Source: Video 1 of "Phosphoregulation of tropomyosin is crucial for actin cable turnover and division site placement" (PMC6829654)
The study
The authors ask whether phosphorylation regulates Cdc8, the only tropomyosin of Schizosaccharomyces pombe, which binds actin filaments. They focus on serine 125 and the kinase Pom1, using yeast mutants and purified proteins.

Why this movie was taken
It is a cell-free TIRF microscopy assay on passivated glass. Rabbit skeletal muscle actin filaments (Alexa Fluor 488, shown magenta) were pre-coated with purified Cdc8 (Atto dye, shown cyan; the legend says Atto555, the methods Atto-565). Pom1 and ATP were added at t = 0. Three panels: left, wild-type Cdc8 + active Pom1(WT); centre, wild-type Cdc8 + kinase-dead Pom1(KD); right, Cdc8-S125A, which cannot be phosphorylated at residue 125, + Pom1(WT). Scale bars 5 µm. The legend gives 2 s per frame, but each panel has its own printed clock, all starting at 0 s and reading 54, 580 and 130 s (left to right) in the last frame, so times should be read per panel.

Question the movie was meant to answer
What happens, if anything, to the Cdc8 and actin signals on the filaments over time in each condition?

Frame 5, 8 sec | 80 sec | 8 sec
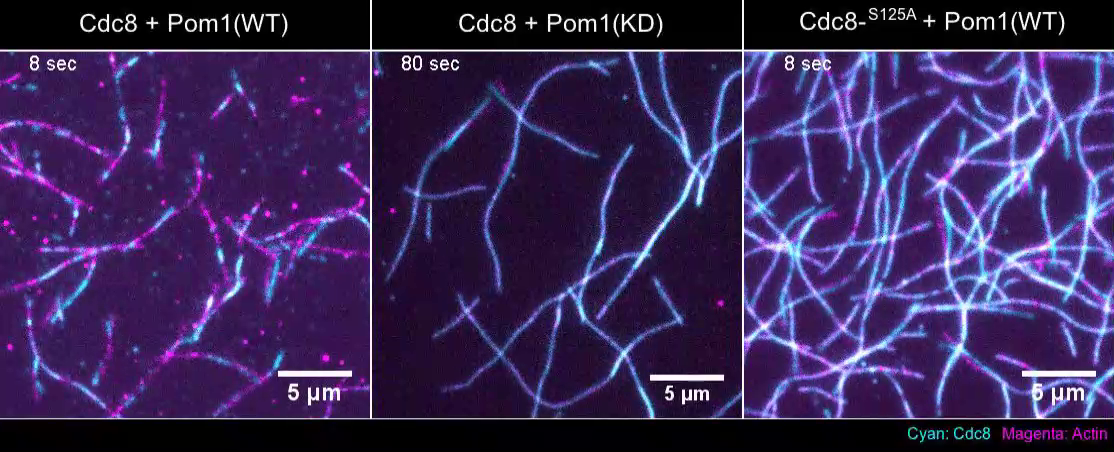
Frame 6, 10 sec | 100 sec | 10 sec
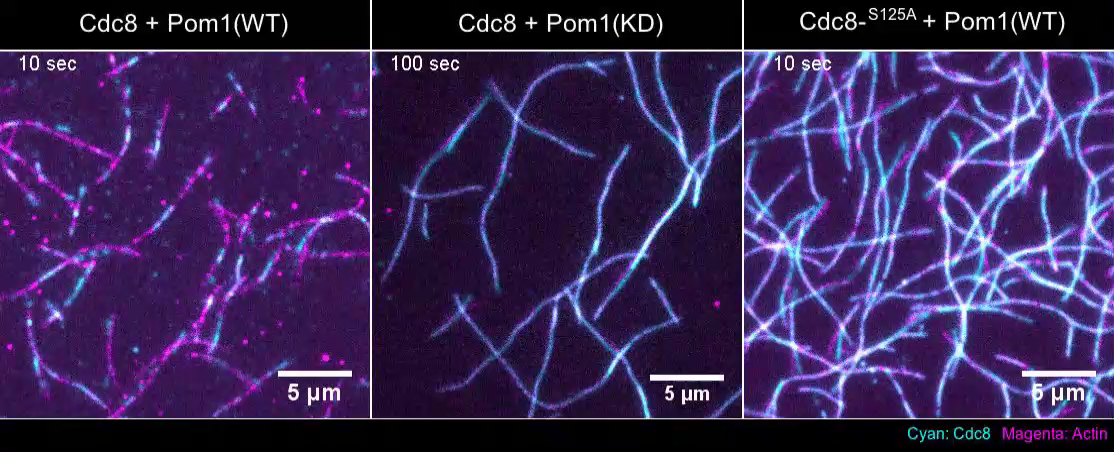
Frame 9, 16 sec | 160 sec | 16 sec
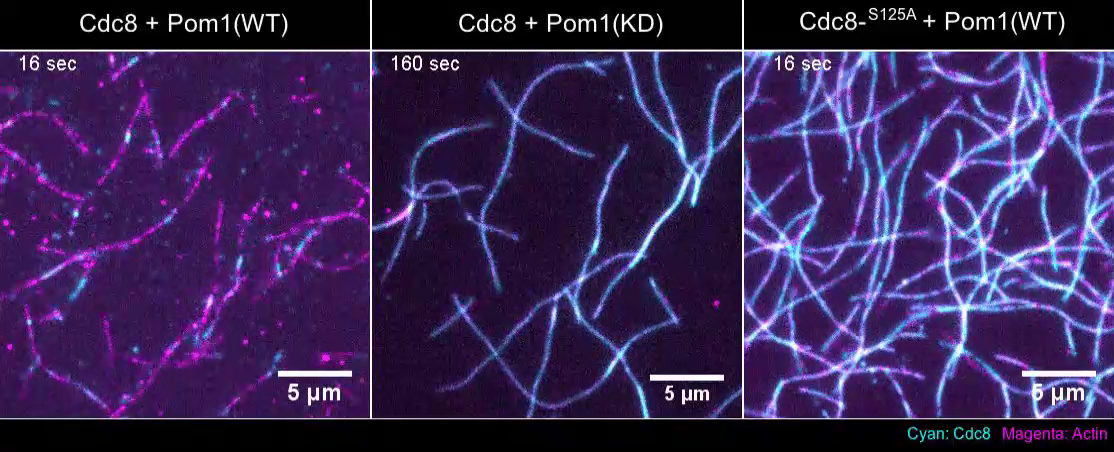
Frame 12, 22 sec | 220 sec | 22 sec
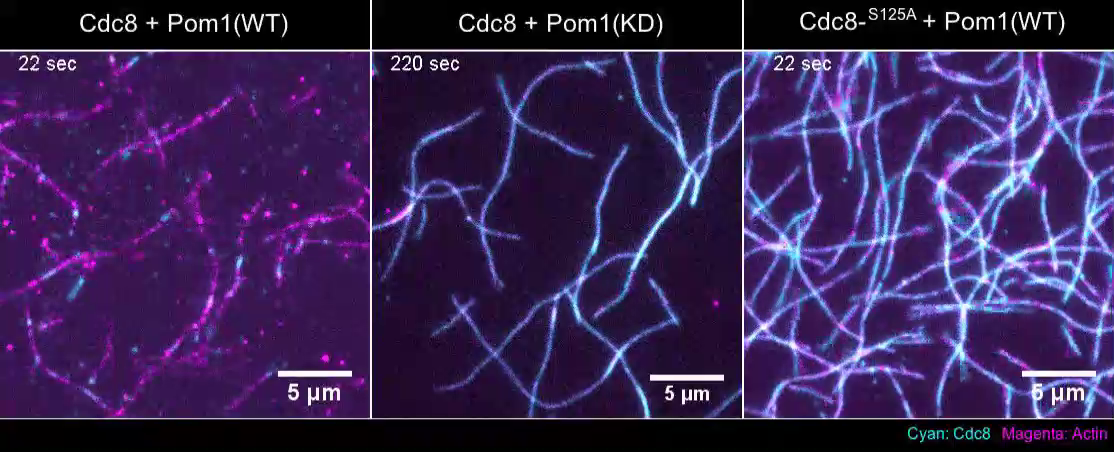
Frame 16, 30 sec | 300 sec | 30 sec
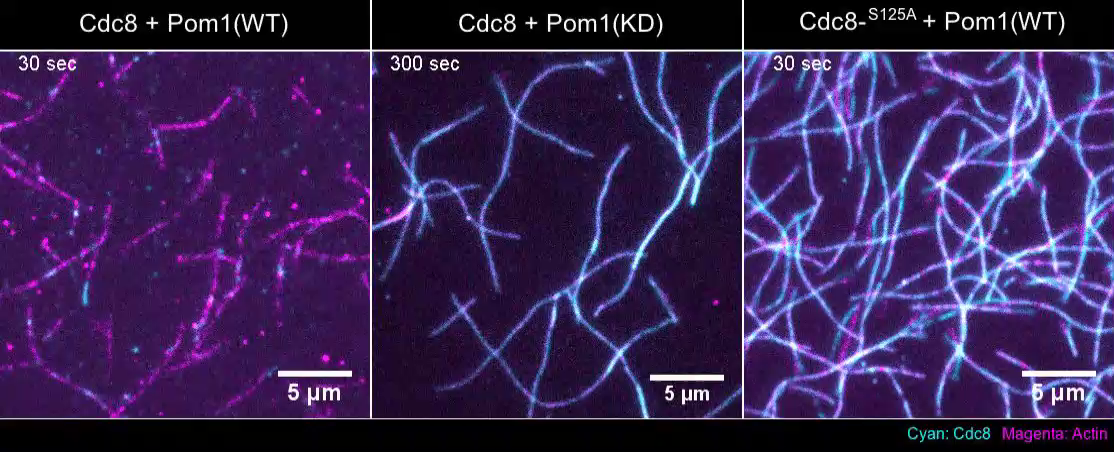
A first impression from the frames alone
Cdc8-rich rod with almost no actin signal outlasts nearly all other Cdc8. Seen: a straight Cdc8 rod of about 1.5-1.9 µm remains after most other Cdc8 has gone. It moves as one unit and has much weaker actin signal than the thin actin leading into it and beyond it. It is absent at 48 s, visible again by 52 s and not visible at 54 s. The background does not explain why actin is dim exactly where Cdc8 persists. Inference: Alexa 488 on actin may be quenched by energy transfer to the Atto dye on dense Cdc8, the segment may hold poorly labelled actin, or it may be a Cdc8 assembly that resists the kinase. The first option matters most because Cdc8 loss could then raise actin signal and bias the coverage readout.

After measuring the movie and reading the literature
Last tropomyosin stretch on a dim, swinging filament
On one loosely held actin filament a short stretch of tropomyosin outlasts most of the rest and its actin looks faint, but none of 8 fixed stretches brightened severalfold after losing tropomyosin, so this is best read as the last coating on one dim, moving filament and not as general dye quenching.

The tests that would settle the cause (acceptor bleaching, raw channels, swapped dyes) cannot be run on this compressed video. What follows separates what is seen, on one filament, from what is inferred.

When active Pom1 is added, most Cdc8 leaves the actin within about 20 s. One straight rod persists on a side filament. It was found in 18 of the 19 frames from 9 to 27, drops out of both channels at frame 25, returns, and is gone at frame 28, just before the panel freezes. It is the end of a longer story: the same filament carried about 4.4 µm of Cdc8 at frame 5, and the coating shortened to 1.35 µm. Shrinking last domains are already described for muscle tropomyosin.

Actin under the rod is faint but above background, about 100 units against a null of 1 ± 45. Video compression does not explain this. Actin is not dim only where Cdc8 persists: it is brighter just before the rod in 11 of 13 frames, but dimmer just beyond it in 12 of 13, and the filament was already dim when fully coated.

The first reader's main worry was that Cdc8 quenches the actin dye and biases the coverage readout. On fixed filaments that prediction fails. All 8 segments lost more than half their Cdc8; their actin, corrected with static dots, changed by a median factor of 0.97 (0.71-1.15). One rose more than 10% and none doubled. Actin also tracks Cdc8 positively within filaments in the control panels and in 4 of 4 Cdc8 panels of the other two movies. Mask selection, bundling and unknown display gain leave room for a small effect.

The likeliest cause is imaging. More mobile coated segments have lower actin/Cdc8 ratios in 3 of 3 panels, including the kinase-dead control, and the paper admits drift between channels; its Figs. 3E and 3G show similar streaks. Against this, the mobility effect is far smaller than the rod's deficit, the rod's Cdc8 is sharp, no displaced actin is seen beside it in frames 6-10, and the actin leading in is twofold brighter. Poor labelling, or quenching confined to this rod, therefore remains possible. The passages and assay figures examined do not report the rod. With a single example and an ordinary likely cause, interest is low.

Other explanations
1. General quenching of Alexa 488 by the Atto dye, large enough to bias coverage: about 3%. AGAINST: all 8 fixed segments in the strictest mask lost over half their Cdc8 between frames 2-3 and 8-10; dot-corrected actin changed by a median factor 0.97 (0.71-1.15); 1 of 8 rose more than 10%, 0 of 8 doubled. Looser masks: 1 of 9 and 1 of 10 rose more than 10%, none doubled. Pooled: Cdc8 73 to 16.5, corrected actin 0.94-1.04 in frames 2-9, then falling to 0.72 by frame 28. FOR or limiting: one segment near (61,266) rose 1.15-fold and one near (172,349) 1.16-1.18-fold in the looser masks; uncorrected actin rose up to 14% over frames 1-3; correlation was slightly negative (-0.10) in the left panel at frame 5; masks favour filaments visible throughout; display gain is unknown. A small effect is not excluded.
2. Quenching confined to this dense rod: about 10%. FOR: bare actin just before it is twofold brighter. AGAINST: bare actin just after is dimmer; at 24-30 px from the pivot Cdc8 fell from about 790-1300 (frames 5-12) to under 90 (frames 20-24) while actin fell from 83-232 to 12-79. The filament may slide, so these may not be the same subunits.
3. Poorly labelled actin: about 20%. FOR: dim from the start. AGAINST: at 5% label about 27 dyes are expected in 1.5 µm (about 370 subunits/µm, established knowledge), so chance alone is unlikely.
4. Cdc8 assembly without actin: about 7%. FOR: very low red, and red near zero just beyond the rod. AGAINST: red on it is above background on average; it derives from a coated filament with bare actin leading in.
5. Kinase-resistant Cdc8: cannot tell. It shortens throughout, and other Cdc8 spots persist on anchored filaments.
6. Codec artefact as cause: about 3%.

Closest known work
Nearest: PMC6287813 (opened, passages), Tpm1.1 on single one-point-tethered actin filaments: dissociation by shrinking domains with last-dissociation points. Same: a shrinking last domain. Differs: washout and not kinase, Alexa 647 label, no actin deficit in the passages read. Left as new: only one example of such a domain under Pom1, with faint actin.
PMC5404920 (opened, passages): Cdc8-I76C on Alexa 488 actin, 0.5-2 µm stretches, one or two cables, stripping from a few sites by fimbrin.
PMC7411518 (opened, passages): phosphoserine-125 Cdc8 fails to bind; no rod described in them.
PMC3807590 (not opened, search abstract): FRET between tropomyosin and actin Cys374, so transfer is physically plausible; different dyes.

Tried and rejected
Severalfold dequenching on fixed segments: 0 of 8. Uncorrected ridge masks rose 9-14% from frame 1 to 3 then declined; the pooled dot-corrected mask went 0.96 to 1.02. Channel displacement beside the rod: not seen in frames 6-10, though some other mobile segments are offset by 2-12 px. Red loss by the codec: rejected by simulation. The bright actin blob beyond the rod in frames 18-21 could not be assigned to the same filament, since a separate short filament lies there. Mobility as the full explanation: direction agrees in 3 of 3 panels but size falls short.

